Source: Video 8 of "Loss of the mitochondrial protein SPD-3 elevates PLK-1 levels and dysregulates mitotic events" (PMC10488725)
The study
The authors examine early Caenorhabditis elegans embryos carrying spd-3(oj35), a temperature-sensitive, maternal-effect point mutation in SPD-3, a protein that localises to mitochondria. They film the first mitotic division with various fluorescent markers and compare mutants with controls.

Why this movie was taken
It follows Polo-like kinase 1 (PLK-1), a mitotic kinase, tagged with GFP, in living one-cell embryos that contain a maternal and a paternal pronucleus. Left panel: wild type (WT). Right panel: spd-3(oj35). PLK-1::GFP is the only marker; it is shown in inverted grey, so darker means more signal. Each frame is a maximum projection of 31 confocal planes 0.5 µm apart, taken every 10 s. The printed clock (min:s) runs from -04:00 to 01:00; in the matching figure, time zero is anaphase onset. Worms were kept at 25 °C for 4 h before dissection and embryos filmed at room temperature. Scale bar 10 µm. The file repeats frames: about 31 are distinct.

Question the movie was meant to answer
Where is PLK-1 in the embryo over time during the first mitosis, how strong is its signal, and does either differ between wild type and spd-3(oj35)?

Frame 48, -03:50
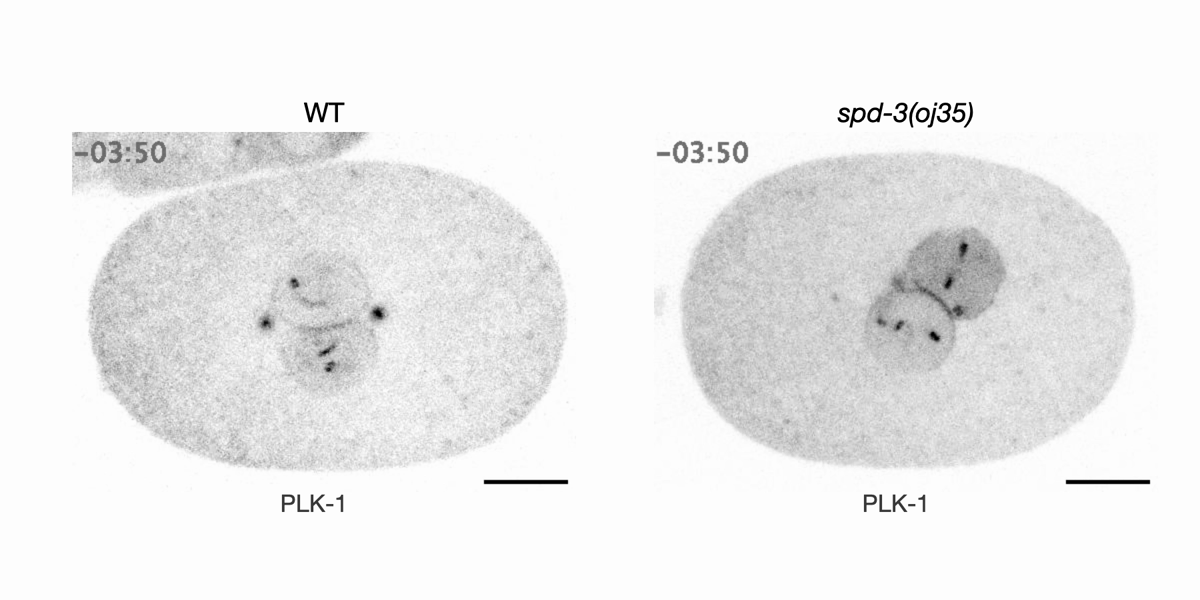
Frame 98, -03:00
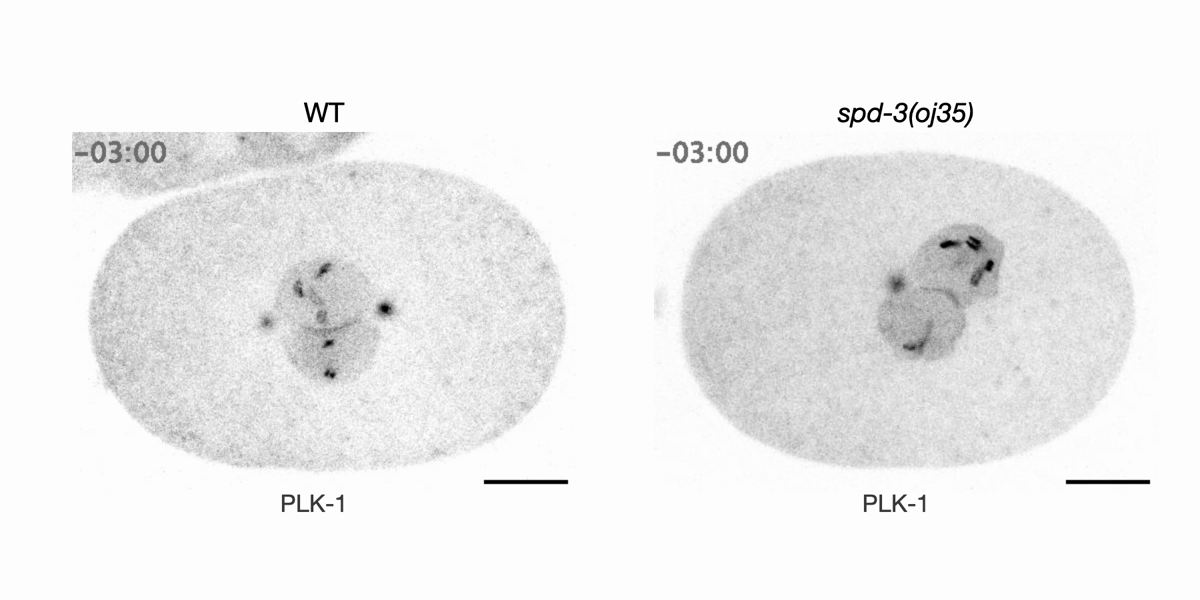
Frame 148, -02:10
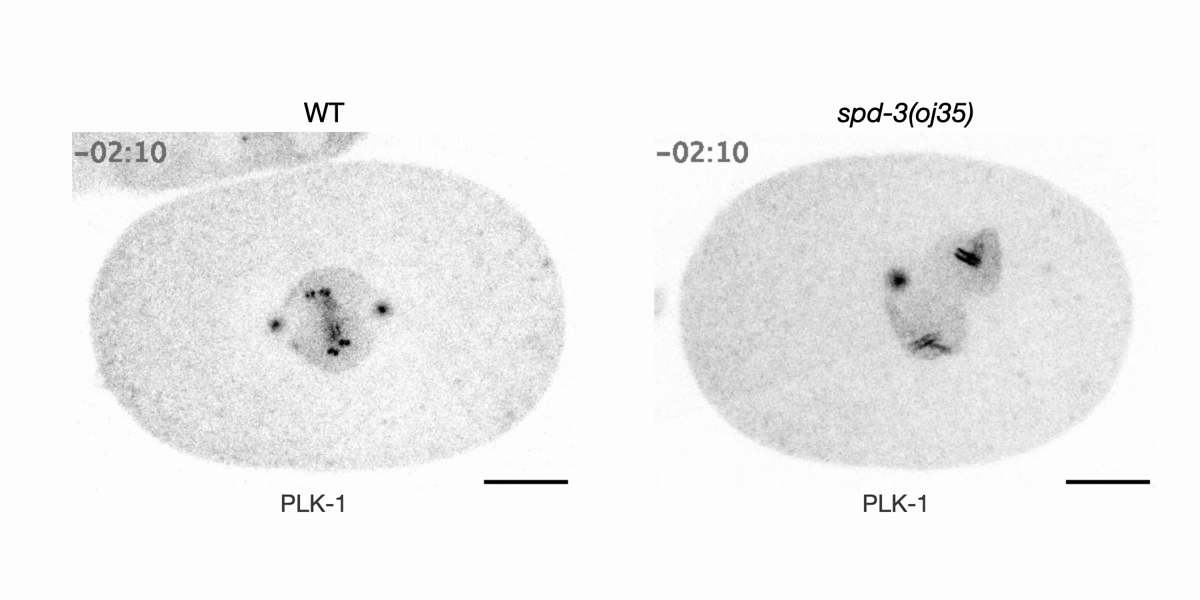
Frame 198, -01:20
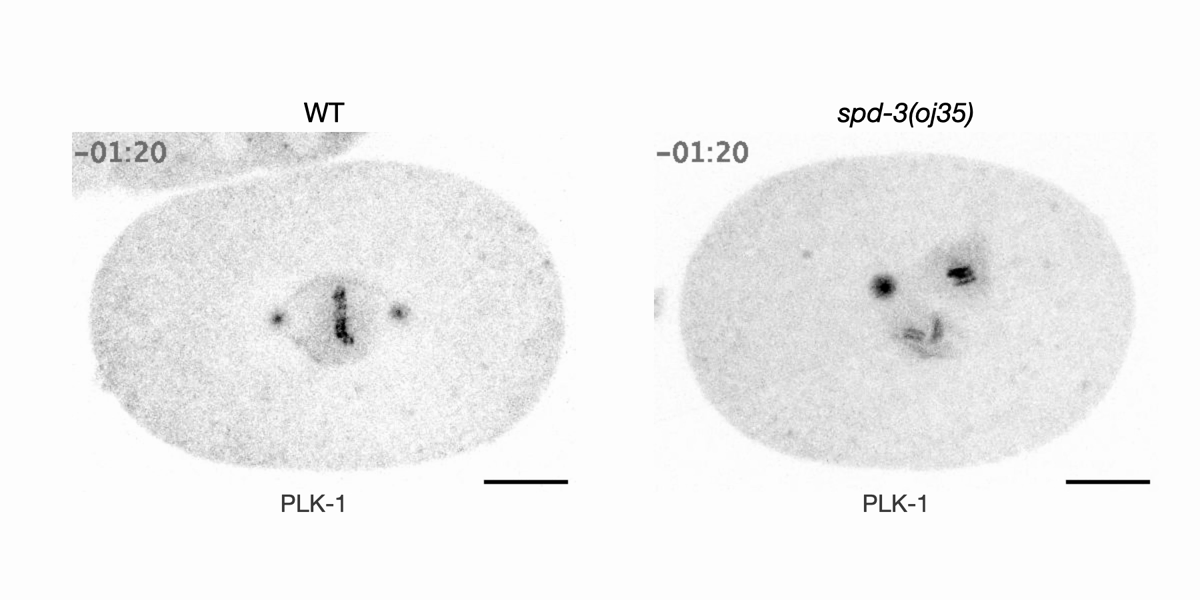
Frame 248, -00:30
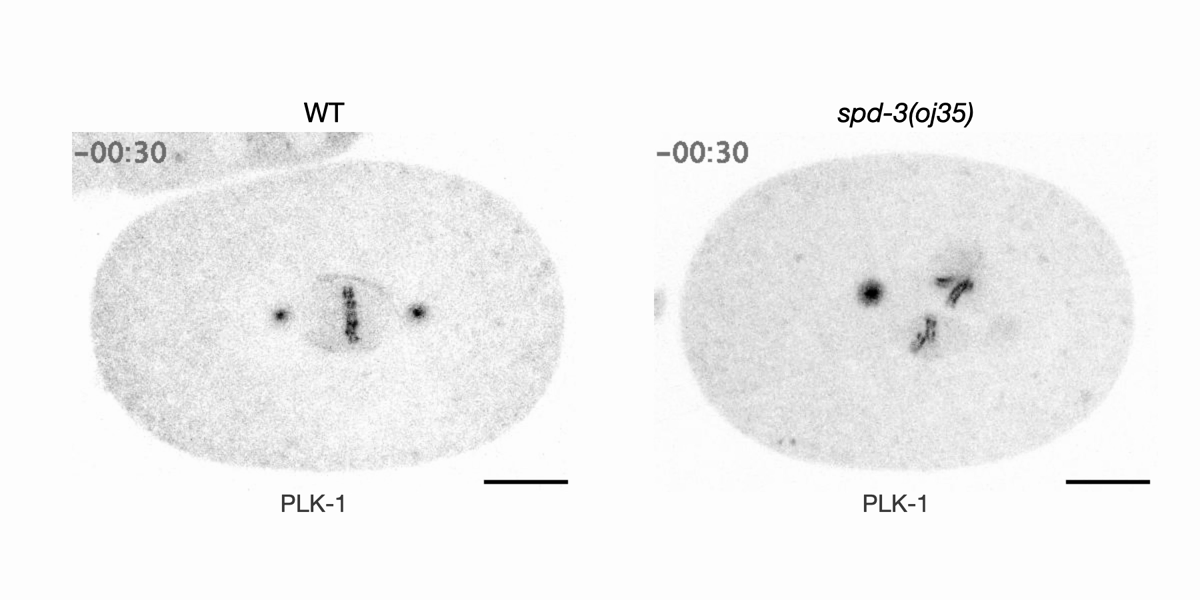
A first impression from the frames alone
The PLK-1-lined border stays with one pronucleus after its partner has retracted. Between -03:00 and -02:30 the richer pronucleus becomes angular and shrinks around its chromosomes. A thin PLK-1 rim still follows the rounded paler pronucleus, including the former contact side. A curved border lasts around its chromosome group until about -00:50. In wild type the interface vanishes as the two sets gather together. Known: PLK-1 at pores promotes pore and lamina disassembly. Here PLK-1 is present on a border that persists, so recruitment may not be limiting. Activity, substrate access or membrane remodelling could be.

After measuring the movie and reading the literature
PLK-1 rim briefly stays on one pronucleus
In one mutant worm embryo one parental nucleus crumples first, and the thin line of PLK-1 kinase at their contact stays for about half a minute on its rounder partner before fading; the paper already reports that the lamin of the two nuclei comes apart unequally.

When two pronuclei meet in the worm zygote, PLK-1 gathers on the envelopes between them and helps take apart pores and lamina. The first reader saw that in spd-3(oj35) this line stays with the paler pronucleus after the richer one shrinks, and suggested that PLK-1 recruitment is therefore not limiting. Two limits come first: this is one mutant embryo, and no movie shows PLK-1 together with lamin, pores or a tracer, so cause is untested.

The line is real. At 8 of 8 time points from -4:00 to -2:50 the contact arc exceeds both sides by 24-46 grey levels, against a cytoplasmic null of 3.5 +/- 0.9. It is not just the edge of a soluble pool: PLK-1 on its two sides evens out by -3:00 to -2:50 while the line is still strong. As the partner pulls away, the line is found on the paler pronucleus in sectors where the outside has fallen towards cytoplasmic level (-2:50 to -2:40), though part of that border was already free.

The duration is overstated. The strong line drops within one 10 s step after -2:50. Weak pieces may last to about -2:20, close to noise, and none is resolved after -2:00. The curved border seen until -0:50 lies on the far side of the chromosomes; wild type shows a similar line around its spindle, as published. The wild-type interface lasts to about -2:50 or -2:40 on the same clock, so longer persistence in the mutant is not shown. Timing from NEBD might change this, because the mutant takes longer to anaphase.

Other markers agree in part. The posterior pronucleus is angular first in 3 of 3 mutant embryos. It loses its lamin first in the 1 lamin movie. ER and NPP-22 membranes, however, remain on both pronuclei, and mutant lamin overall fades sooner than wild type in that movie. The paper reports earlier paternal lamin loss, more PLK-1 in the paternal pronucleus and late scission. That the paler pronucleus is maternal is inferred.

My reading: PLK-1 on the envelope of the later-disassembling, probably maternal, pronucleus, fading as that envelope comes apart (about 0.65). PLK-1 reaches pores before permeabilisation in normal embryos, so its presence on a standing border does not point to failed activity or hidden substrate. What is left as new is a small detail of a reported asymmetry, in one embryo.

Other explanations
1. Edge of a soluble PLK-1 pool in a spindle/ER domain: excluded as the whole account for -4:00 to -2:50; likely for most of the outline after -2:00 (about 0.7).
2. The late curved line (-1:20 to -0:50) is ordinary PLK-1 on the remnant envelope around the spindle: similar WT line (1 of 1) and PMC7544505; about 0.7.
3. Projection overlap of two tilted envelopes strengthens the early line; does not explain sectors whose outside is near-cytoplasmic; about 0.15 as main cause.
4. Genuine resistance of the maternal border (low PLK-1 activity, hidden substrate, altered membrane): untested, not needed; about 0.1.
5. Effect of aligning to anaphase: mean NEBD-to-anaphase is longer in the mutant (Fig S10E), so the rim may outlast WT relative to NEBD; NEBD cannot be dated here.

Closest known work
PMC10488725 (source, opened): nearest; same asymmetry by lamin and by nucleoplasmic PLK-1. Left as new: only that the PLK-1 rim follows the paler pronucleus for about 20-40 s (1 embryo).
PMC7544505 (opened): in wild type PLK-1::sGFP is enriched between the parental chromosomes before NEBD, later on the envelope remnant around the spindle, and triggers lamina loss; no mutant asymmetry.
PMC10355831 (opened): PLK-1 reaches the envelope 250 s before anaphase, before NPP-10N loss and permeabilisation; some nucleoporins and lamina persist on remnant envelopes to the metaphase-anaphase transition.
PMC8956289 (abstract only): PLK-1/lamin and cortical pulling forces in pronuclear scission.

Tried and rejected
Reading the border after -2:00 as a bound rim: ridge near noise. Comparing rim lifetime with WT by automatic fits: WT fits lock onto chromosomes after about -2:40. Null inside the nuclei: contaminated by chromosomes and rim, values to 38, dropped, so the only valid null is cytoplasmic and may be too lenient. Pool values later than about -2:20 are contaminated by chromosomes (richer jumps to 53-58 at -2:10 to -1:50; paler to 99 at -1:30). Free-border fits in a check often lock onto chromosomes. NEBD could not be dated. V5/V6 membrane markers did not repeat the border asymmetry.

